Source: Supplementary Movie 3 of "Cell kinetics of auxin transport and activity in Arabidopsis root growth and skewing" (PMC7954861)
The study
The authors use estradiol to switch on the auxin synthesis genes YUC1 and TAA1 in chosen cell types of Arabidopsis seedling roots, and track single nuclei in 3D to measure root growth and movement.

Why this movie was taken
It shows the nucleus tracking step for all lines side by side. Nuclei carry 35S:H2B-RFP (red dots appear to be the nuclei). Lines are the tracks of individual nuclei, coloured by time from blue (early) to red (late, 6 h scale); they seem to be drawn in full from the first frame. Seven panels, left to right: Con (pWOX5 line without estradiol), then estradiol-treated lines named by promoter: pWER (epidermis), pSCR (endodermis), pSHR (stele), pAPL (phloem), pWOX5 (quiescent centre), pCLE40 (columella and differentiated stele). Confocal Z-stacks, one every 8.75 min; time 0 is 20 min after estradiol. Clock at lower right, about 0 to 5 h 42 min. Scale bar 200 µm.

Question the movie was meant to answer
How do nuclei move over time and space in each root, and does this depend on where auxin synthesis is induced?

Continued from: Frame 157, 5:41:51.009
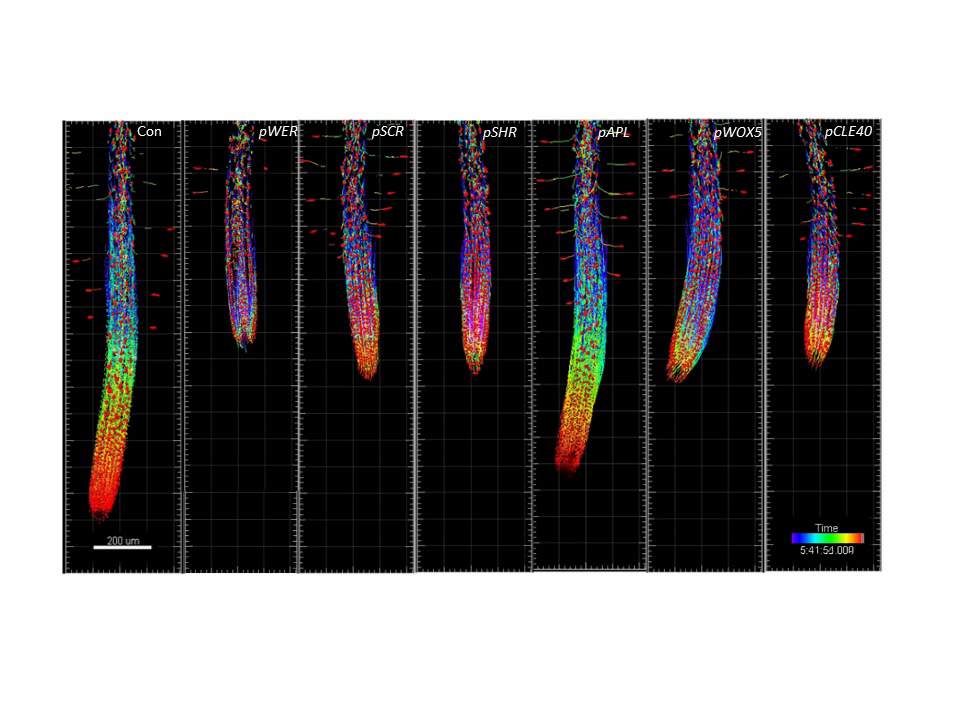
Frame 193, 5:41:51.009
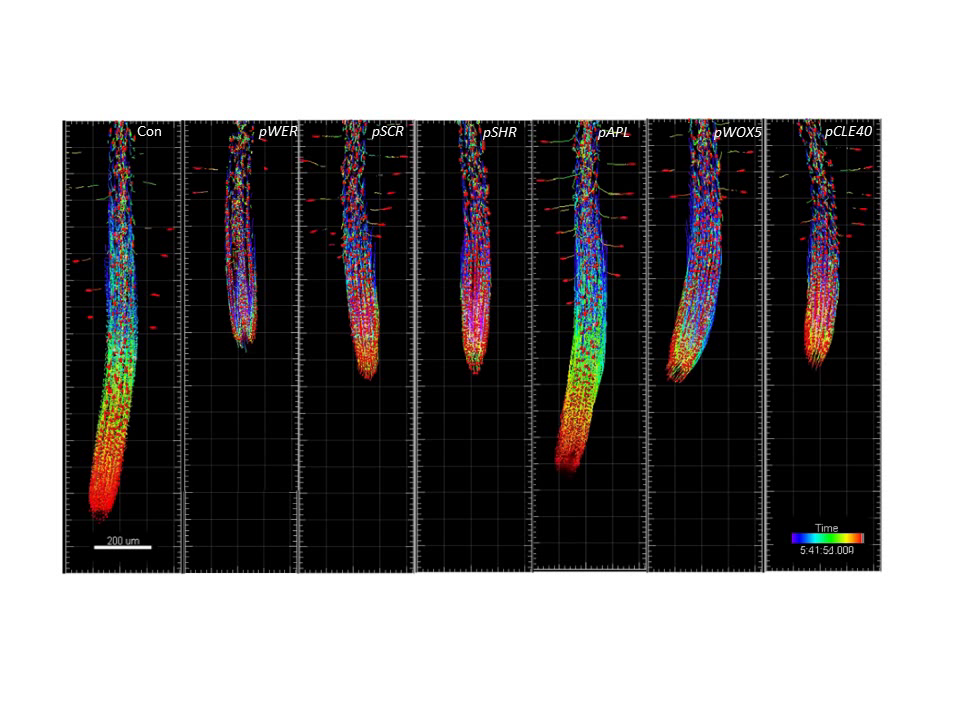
The seven roots do not change here: the clock stays at 5:41:51 and every nucleus holds its position, so this is still the held final image and says nothing about growth after that point.

The finished tracks separate the restrained roots from one another. In pSCR and pCLE40, late track times gather toward the tip, while earlier times dominate shootward. That gradient fits meristems that were still being pushed slowly forward, at about 0.3-0.4 µm/min in the last hour, by some remaining elongation, so the restraint was strong but incomplete. In pSHR, early and late times are more mixed along the meristem, consistent with almost no late displacement. The pWER tip has few late-time tracks, partly because its cap nuclei were probably lost to tracking. Its surviving meristem nuclei nevertheless stopped advancing by about four hours, so growth there did all but cease.

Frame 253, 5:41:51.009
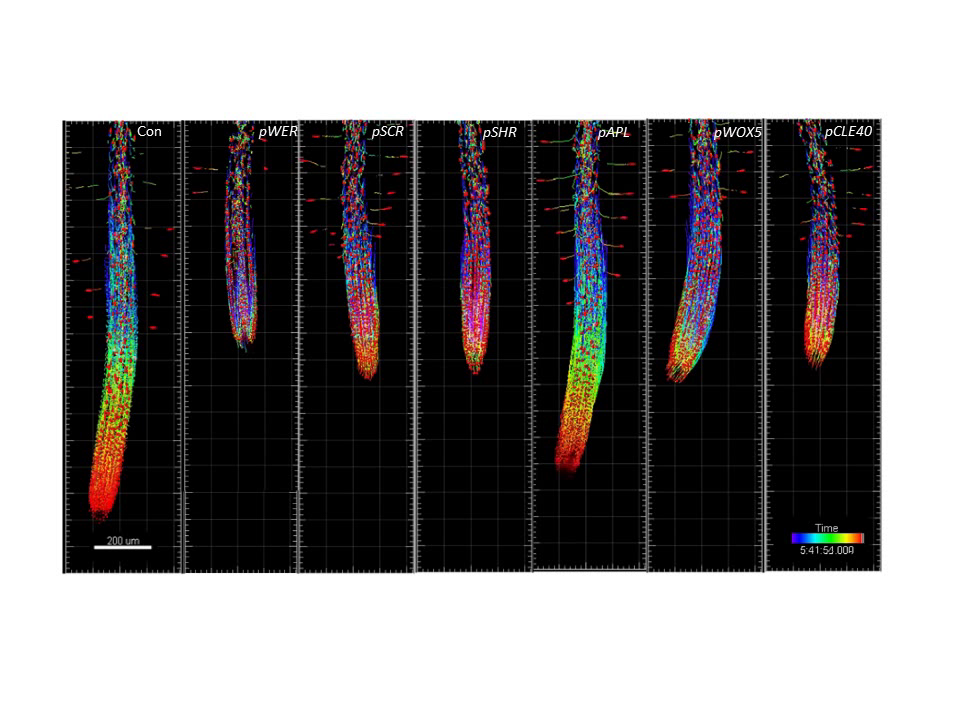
The recording is still held at 5:41:51, and no nucleus moves in any of the seven roots, so this interval adds nothing about growth, recovery or auxin response.

The finished pAPL tracks do add a detail about hair cells. Several of the longer flank tracks leave the root axis slightly shootward of where the nucleus ends up, bending tipward before running outward. In other work, an Arabidopsis hair emerges near the rootward end of its epidermal cell, and the nucleus moves into it after the bulge forms. The bend could therefore record a nucleus travelling toward that end and then into the hair. A last bit of elongation carrying the whole cell tipward would leave a similar curve, and without cell outlines the two cannot be separated.

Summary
An Arabidopsis root lengthens when cells behind the meristem expand and push the tip forward. Meristem nuclei, marked by H2B-RFP, are carried along with it. Estradiol induces YUC1 and TAA1, which make auxin, and excess auxin restrains expansion in other work [PMC10264606].

The uninduced control advanced about 680 µm by clock 5:41, rising from 1.5 to about 2.4 µm/min near 2:40 and easing to 1.6 at the end. Induced pAPL covered about 550 µm. pWOX5 moved nearly as fast as the control for the first hour, then slowed, ending near 200 µm with no recovery. pSHR and pWER also started near 1.1-1.4 µm/min but slowed within the first hour, ending near 140 and 105 µm. pSCR gained about 170 µm and pCLE40 about 140 µm; both were still creeping at 0.3-0.4 µm/min in the last hour, so their restraint was incomplete.

From about 2:40-3:00, flank nuclei moved outward, probably within root hairs, in fast and slow roots alike. This nuclear travel is separate from axial growth. Auxin itself was not imaged.

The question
The movie answers this partly. It shows clearly how nuclei move. From 0:00 to 5:41, control and pAPL meristem nuclei travel far and together, the oldest nuclei soon stay put, and the other lines are displaced much less. The final frame shows this best.

Dependence on source tissue is supported but not proven. Epidermal induction went with the least movement, and restraint set in earlier in pWER and pSHR than in pWOX5. The 1:47 and 3:41 frames show pWOX5 falling behind its uninduced control, the best-matched comparison. Phloem induction slowed growth only mildly, but in the paper's companion recording of these roots the auxin reporter DR5 rises in every induced line except pAPL. Its growth may therefore reflect little auxin rather than the position of the source. Each line is one root, and only pWOX5 has its own uninduced control. pCLE40 was slow from the start.

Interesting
Hairs begin nearer the tip in some slowed roots, not all. At 5:41 they start about 450 µm behind the tip in pSCR and pCLE40 and about 550 µm in pWER, but about 650 µm in both pWOX5 and control, and pSHR shows none in view. Cells may mature before being pushed away, or auxin may promote hairs directly. I am fairly sure of the spacing, unsure of the cause. Slowing elongation without auxin, with cell outlines labelled, would test this.

pWOX5 veers more steeply than control or pAPL for the distance grown, although all three lean the same way. Its lean begins by 0:38, before it slows, whereas control and pAPL lean mainly after about 2:40. Uneven auxin across the elongation zone could bend it, but this early start makes ordinary skewing or initial tilt at least as likely. I am fairly sure of the geometry. Replicates with a known gravity direction and an auxin reporter such as R2D2 would help.

pWER meristem nuclei look sparser by 1:02. In the companion raw recording, H2B-RFP signal dims in the inner tissue and cap of this root within about 50 minutes, so detection loss is likely. Focus, reporter loss or cell damage could cause the dimming. My confidence in the cause is low. Raw stacks and propidium iodide staining, with uninduced pWER, would distinguish these.

